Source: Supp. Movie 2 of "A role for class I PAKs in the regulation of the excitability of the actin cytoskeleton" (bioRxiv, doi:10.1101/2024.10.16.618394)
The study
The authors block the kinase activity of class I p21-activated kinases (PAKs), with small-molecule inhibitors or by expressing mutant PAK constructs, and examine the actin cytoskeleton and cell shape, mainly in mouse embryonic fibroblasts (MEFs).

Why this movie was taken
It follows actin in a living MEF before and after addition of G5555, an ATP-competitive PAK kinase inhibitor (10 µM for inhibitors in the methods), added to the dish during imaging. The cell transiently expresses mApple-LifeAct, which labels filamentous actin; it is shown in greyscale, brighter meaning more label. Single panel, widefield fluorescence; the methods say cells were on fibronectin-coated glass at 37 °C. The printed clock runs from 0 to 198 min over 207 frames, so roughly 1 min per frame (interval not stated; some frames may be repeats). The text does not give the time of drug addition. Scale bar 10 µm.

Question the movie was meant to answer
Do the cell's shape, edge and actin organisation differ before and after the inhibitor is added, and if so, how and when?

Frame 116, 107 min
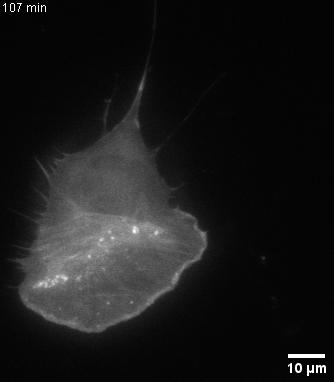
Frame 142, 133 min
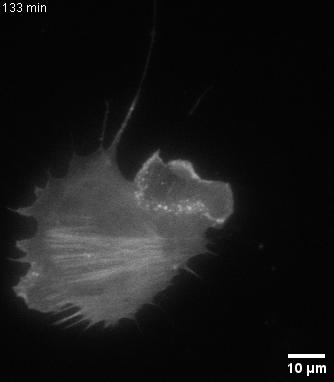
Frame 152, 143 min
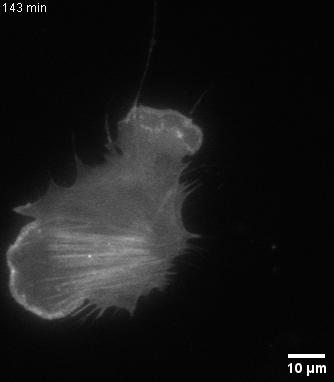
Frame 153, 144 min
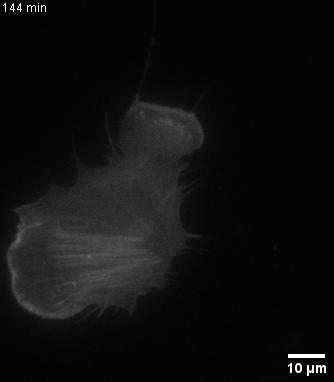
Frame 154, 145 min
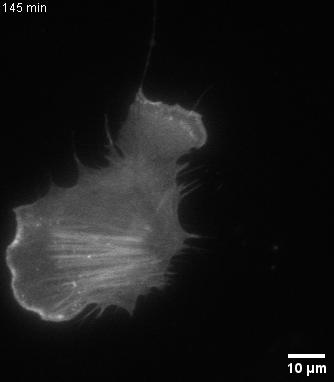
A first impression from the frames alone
Foci belt and lamellipodial rim look like two sides of one closed boundary round a self-contained domain. Seen: foci and rim together enclose a fibre-poor area. The foci side advances on the rim (107-127 min), the enclosed area shrinks, and by 139 min dense foci form an almost closed loop continuous with the rim. Where foci reach the edge, the rim is lost. The first structure after drug was also a ring (35-39 min) whose outer half became the rim. Inference: the lamellipodium may be the inside of an actin wave, with foci as its trailing wall, so front lifetime is set by how fast that wall catches the edge. Actin-based circular ruffles and podosome rosettes are known ring systems, and LifeAct cannot separate them.

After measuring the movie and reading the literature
Actin spots and edge enclose one moving domain
In one cell after PAK inhibition, a belt of actin spots and the bright leading edge together enclose a single moving patch, as the paper already describes; in one episode the edge faded in sequence while the belt was close, but whether the belt causes the fading is untested.

Missing first: no test here separates cause from association, and rim loss near the belt was measured in one episode of one cell, in none of the five other movies opened. The one pre-drug front examined lost its rim within a minute with no belt behind it, so a wall is not needed for rim loss in general.

What is seen. After G5555 a ring of actin foci forms in frames 44-47 and its outer half becomes the smooth rim of a new protrusion. Much later, at 131-139 min, belt and rim again enclose one lumen: 9 of 16 frames tested close once gaps of 1.6-4.3 um are bridged, with area falling from 166-193 to 41-50 um2 before a split and partial recovery. The boundary is beaded rather than continuous. The interior is dimmer than its surroundings in frames 140-144, not in 145-148. No repeated or spliced frames affect the window.

Does it repeat? Belt plus edge enclose a domain in two of five other movies, Supp. Movies 3 and 6; Supp. Movie 4 shows inner rings around kinase-less PAK1. In Supp. Movie 6 LifeAct signal is highest beside the PIP3 border in 5 of 6 frames, with a fragmented mask and one frame against. The best explanation is a PI3K/Rac-active membrane domain edged by branched actin. For the main cell, which carries LifeAct alone, this is inferred.

Does the belt end the front? Loss moves in order from 121 to 129 min along the lower and right edge. In the 17 of 23 sectors with a detected loss, foci lie a median 4.9 um away at loss against 7.0 um at random rim-on times. But a second measure has 8 of 27 sectors losing the rim with the last seen gap at 6.1-30.4 um, and pooled points give a weak, non-monotonic link, AUC 0.635 against a null of 0.529, p=0.079 at 1 min. Retraction first, or a common upstream change, remains as likely.

The paper already holds the main idea. It describes puncta forming a ring behind the leading edge in this movie, Fig. 1H draws rim and belt enclosing the protrusion, and Fig. 4 puts PIP3 inside and PI(4,5)P2 outside. Dictyostelium waves enclose PIP3-rich territory and fibroblast dorsal ruffles behave as expanding and collapsing fronts. What is left is the timing of rim loss against belt distance, in one episode, to be tested in several cells with a PIP3 reporter.

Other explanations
(a) Rim is lost by retraction or tension and the domain then collapses, or a shared upstream change ends both: for, pre-drug loss without belt, 8 of 27 sectors with a wide last gap, weak non-monotonic pooled relation; against, ordered sweep and short distance at loss. 0.5 for the loss step. (b) Podosome belt and ordinary lamellipodium merely adjacent: for, beads and smooth rim look different and the paper calls the puncta podosome-like; against, the ring's outer half becomes the rim and PIP3 fills the shared area in another cell. 0.08. (c) Circular dorsal ruffle: widefield gives no height; against, the paper images similar rings by TIRF and published CDRs reverse 5-10 um from the edge. 0.05. (d) Frame or display artefact: frames clean. <0.02.

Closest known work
Nearest: source preprint 10.1101/2024.10.16.618394 (opened): same domain, ring and PIP3 centre; what is left is rim-loss timing against belt distance. PMC2907310 (opened): Dictyostelium actin waves enclose PIP3-rich, dendritic actin and separate it from bundled actin; same two-state boundary, different organism, no drug. PMC5481797 (opened): fibroblast circular dorsal ruffles as bistable fronts that expand, contract, collapse or pin near the edge, PIP3 patches inside; dorsal and not reaching the edge. PMC3206032 (opened): ventral adhesive actin waves, PI3K- and Rac-dependent, also in primary MEFs (abstract); no enclosed lamellipodium or rim-loss timing in the passages read. PMC5154761 (abstract only): PIP3/Ras/Rac patches ringed by SCAR/WAVE. PMC4289068, PMC2851664 (abstracts only): ruffle wave annihilation, circular actin waves.

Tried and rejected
First nearest-focus distance under 4.5 um as arrival time: early hits 6-29 min before loss, from stray foci, so its rank correlation with loss (0.70) is not used. Radial gap: event-aligned medians fall 7.6 to 3.9 um, but only 11 of 27 sectors have foci at the loss frame. Pooled gap hazard: weak and non-monotonic; low loss below 4 um may reflect corners where belt meets rim (inference). Lumen values at 149, 150, 152 discarded. Supp. Movie 6 automatic PIP3 mask fragmented. Not run: rim-loss test in other movies, which retracts first (edge or belt), Supp. Movie 7. The source text was read in the round after the first gap test was set up and before the null test of a check, so that test was not blind to the paper.

